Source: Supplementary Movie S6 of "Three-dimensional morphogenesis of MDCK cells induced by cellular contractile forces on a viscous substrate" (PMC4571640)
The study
The authors grow MDCK (canine kidney epithelial) cells on Matrigel, a viscous substrate, change its viscosity with genipin (a cross-linker of amino groups; 0, 0.25 or 0.50 mM), and test how substrate viscosity and cell contractility relate to the shape of the cell colonies.

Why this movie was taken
It belongs to a set of three (S4 to S6) comparing the gel around colonies at different viscosities. The text does not say which is which; from the order this is probably the 0.50 mM genipin gel, but that is unsure. It is a single phase-contrast view (10x objective) of a cell colony on gel with embedded 2 µm latex beads. Magenta spheres are software marks on beads; in the paper's similar bead figure, green lines are bead trajectories over 1.5 h. Methods give one image every 5 min for time-lapse; no clock is printed. The white scale bar is unlabelled (50 µm in the similar figure).

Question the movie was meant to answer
Do the beads in the gel around the colony move, and if so how far and in which direction?

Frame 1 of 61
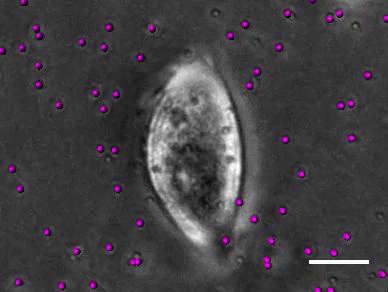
An MDCK colony sits on Matrigel, and the two form one mechanical system. From other work, these kidney epithelial cells hold together through E-cadherin junctions tied to actomyosin and grip matrix proteins such as laminin through integrins, so myosin contraction in the cells pulls on the gel. A viscous gel should yield and flow under a sustained pull, whereas genipin, an amine cross-linker that stiffens collagen gels (PMC9957210), should make it resist. The embedded beads, marked by the tracking software, report which happens: beads carried toward the colony would mean that the gel is being dragged in, and beads that stay put would mean it is holding or that the cells pull weakly.

At the start, the colony is an elongated body with tapered ends, roughly 75 by 150 µm if the bar is 50 µm. Most of its margin is smooth and phase-bright, which suggests a thick, cohesive edge, probably under tension. The lower end differs: there the bright rim is open and fades into a dim, probably thin extension that reaches past the nearest beads. Cell borders are not resolved, so cell number is unclear. Beads lie scattered around the colony, with a few on or beside its lower end, giving both near and far reference points. One frame cannot show force or flow, and the gel's genipin dose, probably 0.50 mM, is unconfirmed.

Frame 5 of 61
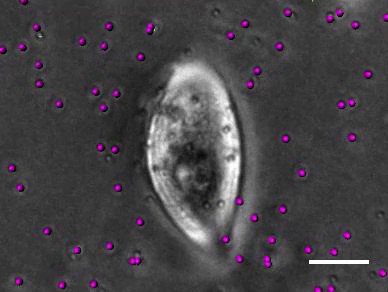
The gel holds its place around the colony over these four intervals, about 20 min if images are 5 min apart. Beads on opposite sides of the colony, near and far, shift together by the same tiny amount, roughly a micrometre or less. This is what stage drift would give, whereas inward flow would move beads on opposite flanks toward each other. Small dark spots within the colony outline, probably unmarked beads in the gel beneath it, also keep their spacing. Any pull from the cells is therefore either resisted by the matrix or too weak or brief to make it flow measurably, and bead positions alone cannot separate these.

The cells themselves are not static: texture in the colony's interior rearranges, and its upper left shoulder becomes more indented, probably as cells there shift or locally retract. The rest of the smooth margin and the tapered shape persist, so the cells remodel locally without spreading outward or visibly dragging the gel in.

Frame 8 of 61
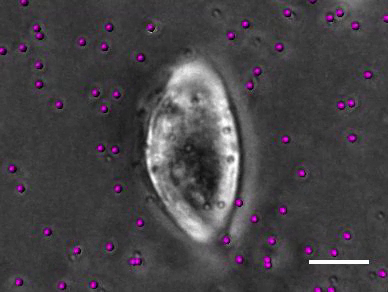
The colony begins to withdraw its lower end over a gel that does not flow with it. In frames 5 to 8 the bright rims on the two sides close together and the tip draws back by roughly 3 to 4 µm, while the dim extension beyond it shortens and the lower right flank moves in by 1 to 2 µm. The cells there are probably contracting or thickening into a rounded end. The beads on both flanks and near both ends again shift together by about half a micrometre; only the bead touching the lower right flank may follow inward by a fraction of a micrometre, near tracking error. The unmarked beads seen through the colony keep their spacing, while a pale rounded body in the darker interior fades and another becomes visible nearer the lower tip, probably cells or their contents moving, or cell height changing.

The indented upper left shoulder partly fills in, and a thin, smooth margin now runs across it. That earlier indentation therefore looks like a reversible local fluctuation, not the start of sustained retraction. The cells probably re-extended or were drawn back into line by edge tension.

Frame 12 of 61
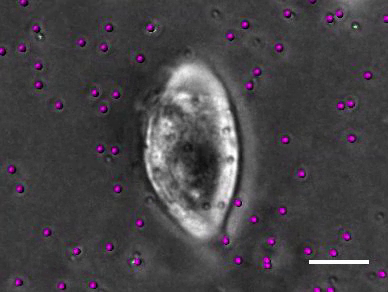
The colony keeps contracting along its long axis and along its lower right flank, while the gel around it hardly follows. Its lower tip draws back by a further 2 to 3 µm and becomes a closed, blunt end, the lower right flank moves in by about 2 µm, and its upper end looks about a micrometre lower. The bead beside the tip stays within half a micrometre, and the bead that touched the lower right flank shifts inward by only about half a micrometre. The edge cells are therefore probably rounding or slipping over the matrix rather than towing it, although thickness changes could mimic part of this.

The upper left shoulder indents again as its thin margin progressively disappears, so the earlier recovery was temporary and this edge is repeatedly unstable. The lower left margin also becomes less smooth, probably as cells there change height or rearrange their contacts. The spots beneath the colony, including one near the left flank, keep their places to within about a micrometre, so the gel under the cells is not being drawn in measurably.

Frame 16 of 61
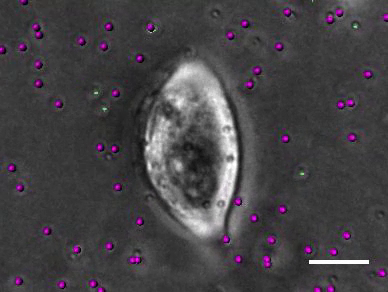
The colony is reshaping its upper end, and the gel along its left flank now yields slightly. Cells along the upper left edge draw into a straighter slope, so the rounded cap becomes more pointed, probably as edge tension pulls the margin taut or the cells there thin. Most beads share a drift of about a micrometre, and the colony tips shift with them, so the lengthwise contraction seen earlier has slowed; the lower right flank stays drawn in.

Inside, the dark zone breaks up into mottled texture, one pale body near its left side brightens and the lower one fades, consistent with continuing cell movement or height change. The spot near the left flank, probably a bead in or on the gel under the cells, moves up along the edge by about 3 to 4 µm. Beads just outside the lower left flank shift the same way by roughly half a micrometre beyond the shared drift, and the bead beside the upper left edge shifts the opposite way by a little under a micrometre. Together these converge along the left flank, as a weak local contraction of the cells would produce. The displacement is small and falls off within tens of micrometres, so it is local strain rather than broad flow.

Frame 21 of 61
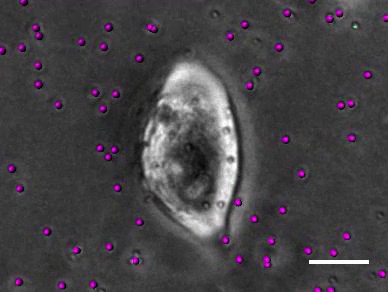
The colony is changing shape at its upper end and left flank, while the gel barely moves. Its pointed upper end broadens again into a blunt cap, so the earlier tapering was a passing fluctuation, not lasting tightening of the edge. Below the cap, a notch sharpens at the upper left shoulder while the left flank bulges outward by about 2 to 3 µm. This is probably one group of edge cells drawing in as its neighbours extend or round up.

Inside, a pale rounded body roughly 15 to 20 µm across gradually emerges near the lower end. That is about cell size, so it is probably a cell rounding, rising or thickening; phase contrast alone cannot tell these apart.

Over this interval of about 25 min, most beads shift together by well under a micrometre. The small offset of the beads outside the lower left flank neither grows nor relaxes much. The spot under that flank moves about a micrometre further along the edge and then starts back, so the local pull there probably peaks in this interval. The cells otherwise change shape over matrix that stays in place.

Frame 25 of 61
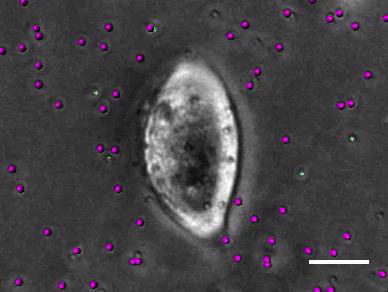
The cells on the left flank draw back in, reversing their recent bulge, and the local strain in the gel beside them relaxes. That margin retreats step by step by about 2 µm over roughly 20 min, while the lower right flank also draws in by 1 to 2 µm, so the lower half narrows from both sides. As the left margin retreats, the shoulder notch softens and the upper end tapers again. The edge therefore seems to alternate between local protrusion and tightening, probably through changing actomyosin tension or cell height.

Inside, the pale, cell-sized body fades and shrinks to a small bright patch. Lasting rounding or detachment is thus less likely than a brief change in cell height, or a cell moving out of focus.

Several beads beside the retreating flank shift by roughly half a micrometre, mainly along the edge toward the lower end, and the spot under the flank moves the same way by about 1.5 µm. Both undo much of their earlier displacement, as an elastic gel would when a pull eases. Beads on the right barely move even as the flank beside them retreats.

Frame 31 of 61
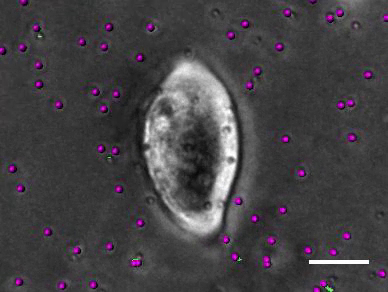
The colony shifts its mass toward the upper end: the lower right flank draws in by about 2 to 3 µm, the lower tip retreats and becomes blunter by 1 to 2 µm, and the upper end extends by about 2 µm. On the left, cells near the shoulder push out by about 2 µm as the middle of that flank draws in by 1 to 2 µm, so the bulge moves up the edge. Within the colony, the pale cell-sized body nearly disappears as a bright patch forms near the left flank, probably from local changes in cell height or movement of cells.

The gel yields only locally. Beads beside the left flank shift together by up to a micrometre, mainly along the edge toward the lower end and slightly toward the colony. The spot under that flank moves the same way by about 3 µm, while beads far to the left keep still, so this is probably weak traction rather than drift.

One bead beyond the lower tip creeps smoothly by about 3 µm, roughly toward the colony, as the lower right flank withdraws. A nearer bead stays within half a micrometre, so the creeping bead is probably loosely held, or attached to something the cells still pull on, rather than carried by flowing matrix.

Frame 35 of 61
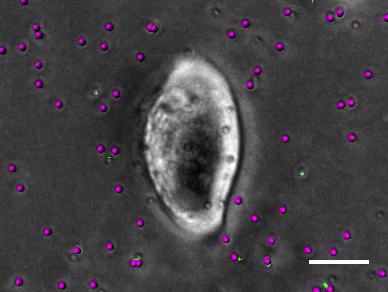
The cells at the upper left are again trading shape between neighbours. The top of the flank bulge draws in by about 1 to 2 µm while the middle of the flank holds, so the shoulder notch opens into a smooth slope, and the pointed upper end then rounds into a broader cap that extends slightly. This further reversal suggests locally fluctuating edge tension or cell height. The lower right flank holds its withdrawn position. Inside, the bright patch by the left flank breaks into granular texture and a pale ring-like outline becomes clearer near the shoulder, probably cells shifting or changing thickness.

The gel shows no new flow. Beads share a drift of less than half a micrometre, and those beside the left flank keep the displacement of up to a micrometre that they gained earlier, while the spot under the flank moves nearly 2 µm further along the edge. The weak local strain there is therefore being held, which tracking noise would not do. The creeping bead beyond the lower tip moves less than a micrometre while the flank near it pauses, so matrix is not being dragged steadily.

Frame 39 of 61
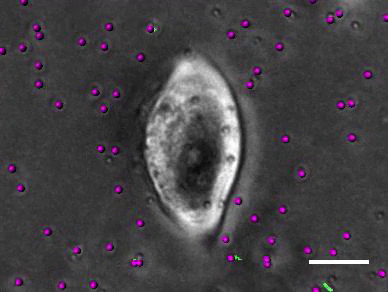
The colony is drawing both ends toward a narrower, spindle-like outline, still without broad movement of the gel around it. Cells at the upper left straighten the shoulder by nearly 2 µm as the broad cap tapers again, and the lower end narrows slightly. The lower right flank stays at its most withdrawn position, while the margin above it moves out by about a micrometre. This is probably another swing in edge tension or cell height. Inside, the ring-like outline near the shoulder dissolves into mottled texture. A pale patch roughly 5 by 10 µm then appears fairly abruptly in the dark zone, beside or over an unmarked bead, probably because a cell or its contents shifted there.

Most beads on both flanks share a drift of roughly half a micrometre or less, with no new convergence on the colony, and the beads beside the left flank keep their small offset. The lone bead beyond the lower tip creeps again, by about 3 µm sideways and partly toward the tip, which brings its smooth displacement since frame 23 to about 7 µm. Its nearer neighbour moves about half a micrometre the same way, so a loosely held bead or very local pulling fits better than broad matrix flow.

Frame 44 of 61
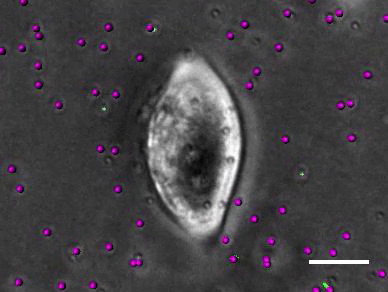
The colony tightens on one side as it re-extends on the other. The left flank draws in gradually by 1 to 2 µm, while the lower right flank, withdrawn until now, moves back out by about 2 µm and the lower tip advances by a similar amount. The left margin changes from scalloped to smooth, with a thin phase-bright rim. This would fit edge cells pulling taut, probably through actomyosin, but a thicker or steeper edge would look similar. The upper end stays tapered, so the narrowing seen earlier persists. Inside, the pale patch beside the unmarked central bead dims and the bead reappears, while another pale, ring-like body comes and goes lower in the dark zone, consistent with cells or their contents shifting over it.

The gel near the colony relaxes rather than follows: beads beside the left flank move back toward their earlier positions by half a micrometre or less. The mobile bead beyond the tip moves back by about 2.5 µm along its own path, in step with the re-extending lower right flank. That smooth reversal suggests a recoverable, local mechanical link to the colony, not sustained pulling of the gel.

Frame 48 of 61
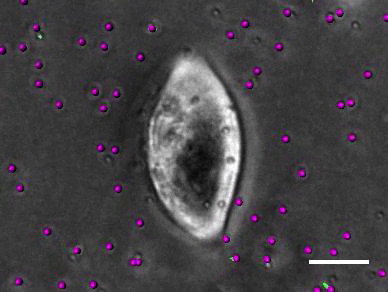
The colony now extends at its lower end. The blunt tip sharpens and advances gradually by about 3 to 4 µm over roughly 20 min, slightly toward the right, and the lower right flank moves out with it by 1 to 3 µm while the left flank holds at mid-height. The narrowing at this end noted earlier therefore gives way to re-extension over ground the colony had left. Edge cells there are probably protruding or relaxing outward, though a change in cell height could mimic part of it.

Inside, the mottled left region resolves into curved streaks parallel to the flank, perhaps cells aligning along a tensed edge, while the ring-like body in the dark zone fades, returns and fades again.

The gel shows no inward flow: beads on both flanks share a drift of about half a micrometre. The mobile bead beyond the tip moves about 2 µm outward, again together with the lower right flank, while its nearer neighbour moves less than half a micrometre. Release of an earlier pull or a weak push would both give this, and it stays confined to one bead.

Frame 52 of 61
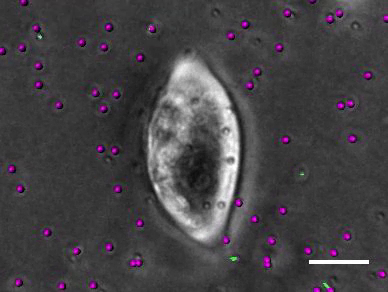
The colony keeps lengthening at its lower tip while its upper left margin buckles in again, and the gel still does not flow toward it. The tip advances about 2 µm beyond the shared drift, the lower left margin moves out by 1 to 2 µm, and the lower right flank recovers by about a micrometre at most, so the re-extension of this end continues. Its edge cells are probably still protruding or relaxing outward. At the upper left, the smooth slope gives way to a notch below a narrower cap, another turn of this edge's fluctuation.

Inside, the curved streaks along the left flank break into mottled texture, so any cell alignment there was short-lived. A ring-like body re-emerges in the dark zone late in the interval, and a pale patch forms near the lower left margin, probably from changing cell height or position.

Beads on both flanks share a drift of roughly half a micrometre without converging. The bead touching the tip moves outward by a few tenths of a micrometre at most, near tracking error. The mobile bead beyond is marked only once after frame 48 (frame 51) and has then hardly moved, so any push on it is small.

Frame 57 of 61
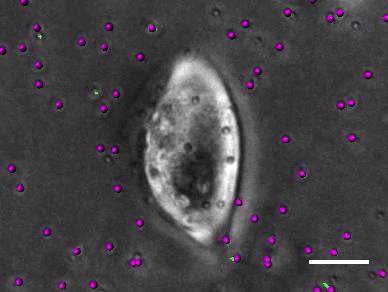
The cells on the left flank push outward again by about 2 to 3 µm, from mid-height down to the lower left, while the gel beside them stays put. Their margin, smooth with a thin rim at first, turns ragged mainly in the last two or three frames, with small irregular projections near the shoulder. Slackening edge tension, small protrusions or blebs, or a change in cell height could each explain this. The lower right flank moves out by a micrometre at most, the upper cap becomes blunter, and the lower tip narrows further, extending only slightly.

Inside, the ring-like body fades and a pale granular cluster appears near the same place late in the interval. The unmarked bead above it becomes clearer without changing its spacing from its neighbours, so cells or their contents probably shift over still matrix.

Beads on both flanks share a drift of roughly half a micrometre without converging or spreading, and the bead beside the narrowing tip follows that drift. The mobile bead beyond the tip regains its mark but shows no clear further travel, as expected if it follows the lower right flank, which has nearly stopped.

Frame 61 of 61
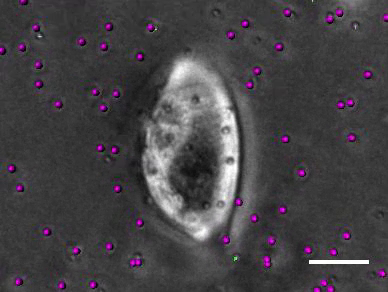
The cells on the left keep reshaping while the gel holds to the end. The left flank bulges a further 1 to 2 µm at mid-height, and slightly more at the lower left, as the notch at the shoulder sharpens. The upper cap narrows, and the lower tip becomes blunter, drawing back perhaps 2 µm, so its earlier lengthening partly reverses. Behind the shoulder, pale bands gradually outline rounded, darker areas, perhaps neighbouring cells thickening at their borders. The granular cluster in the dark zone fades, and the unmarked bead above it dims, returns and dims again without moving, consistent with cells or their contents shifting over still matrix.

The marked beads on both flanks and beside the retreating tip move only about half a micrometre or less, without converging. The mobile bead beyond loses its mark again.

Across the movie, about 5 h if images are 5 min apart, the colony's margin retreated and re-extended by several micrometres, and beads near it moved by a micrometre or two at most and mostly came back. That fits a matrix that strains slightly and recovers, probably the high-genipin gel. Weak pulling by the cells could contribute, but the local displacements show that they do pull.

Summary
This MDCK colony and its Matrigel form a mechanical pair. From other work, actomyosin tension carried through E-cadherin junctions and integrins can drag a viscous matrix inward, while genipin cross-links should resist this (genipin stiffens collagen gels, PMC9957210). Here the colony stayed a compact ellipse, roughly 75 by 150 µm if the bar is 50 µm, and neither spread nor broke up over 61 frames (about 5 h if images are 5 min apart). Its largest change was at the lower end. The open, dim lower tip closed and drew back by about 6 to 8 µm by frame 16 and about 10 µm or more by frame 39. The lower right flank drew in smoothly by about 7 µm over the same time, and the upper end extended by 4 to 5 µm between frames 25 and 52. From about frame 40 to frame 57 the lower tip and lower right flank re-extended over most of the lost ground; the tip then partly drew back. The left flank and shoulder bulged and tightened repeatedly by about 2 to 3 µm. Inside, pale bodies came and went, probably through cell movement or height changes. The colony thus moved its margin over the gel without carrying the gel along.

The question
The beads show no net flow toward or away from the colony. Between frames 1 and 61 nearly all marked beads return to within about 1 µm of their starting positions once shared drift is removed. Beads beside the lower right flank and tip stay within about 2 µm while the margin next to them retreats by 7 to 10 µm. Small, local and reversible motion does occur. Beads left of the colony shift along the edge by up to about 1 µm one way (around frames 16 to 21) and then the other (frames 31 to 39), before mostly recovering. A spot under the left flank, probably a bead, follows the same course with about 8 µm of travel. One bead beyond the lower tip creeps about 7 µm (frames 23 to 39) and then returns most of the way. In the companion movies S4 and S5, beads move by a median of about 12 and 2 µm in 18 image intervals, against about 0.5 µm here. That decline fits increasing genipin from S4 to S6, but the dose is unconfirmed. Since the cells do move nearby beads slightly, a resistant gel is the likelier explanation, though weaker contraction in this colony is not excluded.

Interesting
First, the two sides behave differently. The left margin is ragged and fluctuates over tens of minutes, while the lower right margin stays smooth but makes the largest excursion, one slow withdrawal and return (frames 1, 16, 35, 57). This could mean uneven adhesion or myosin activity within one colony. The difference is fairly certain, its cause unknown. Imaging myosin light chain and paxillin, with and without blebbistatin, would test it.

Second, a dark central zone persists and looks better defined late, with pale bands outlining rounded areas beside it (frames 48, 61). It could be a forming lumen, or simply phase contrast of a thick centre; I have low confidence in a lumen. Confocal imaging of podocalyxin and ZO-1 would decide.

Third, the bead beyond the lower tip moves with the lower right flank, closely so during its return (frames 25, 39, 48). The motion is smooth and follows a real bead, so mistracking is unlikely, unlike a mark near the edge of the field that jumps and lies over no clear bead. It could be loosely held, or tied to the colony by a thin process or matrix strand. Fluorescent beads and labelled matrix imaged in three dimensions, before and after removing the cells, would separate these and measure the recoverable strain.

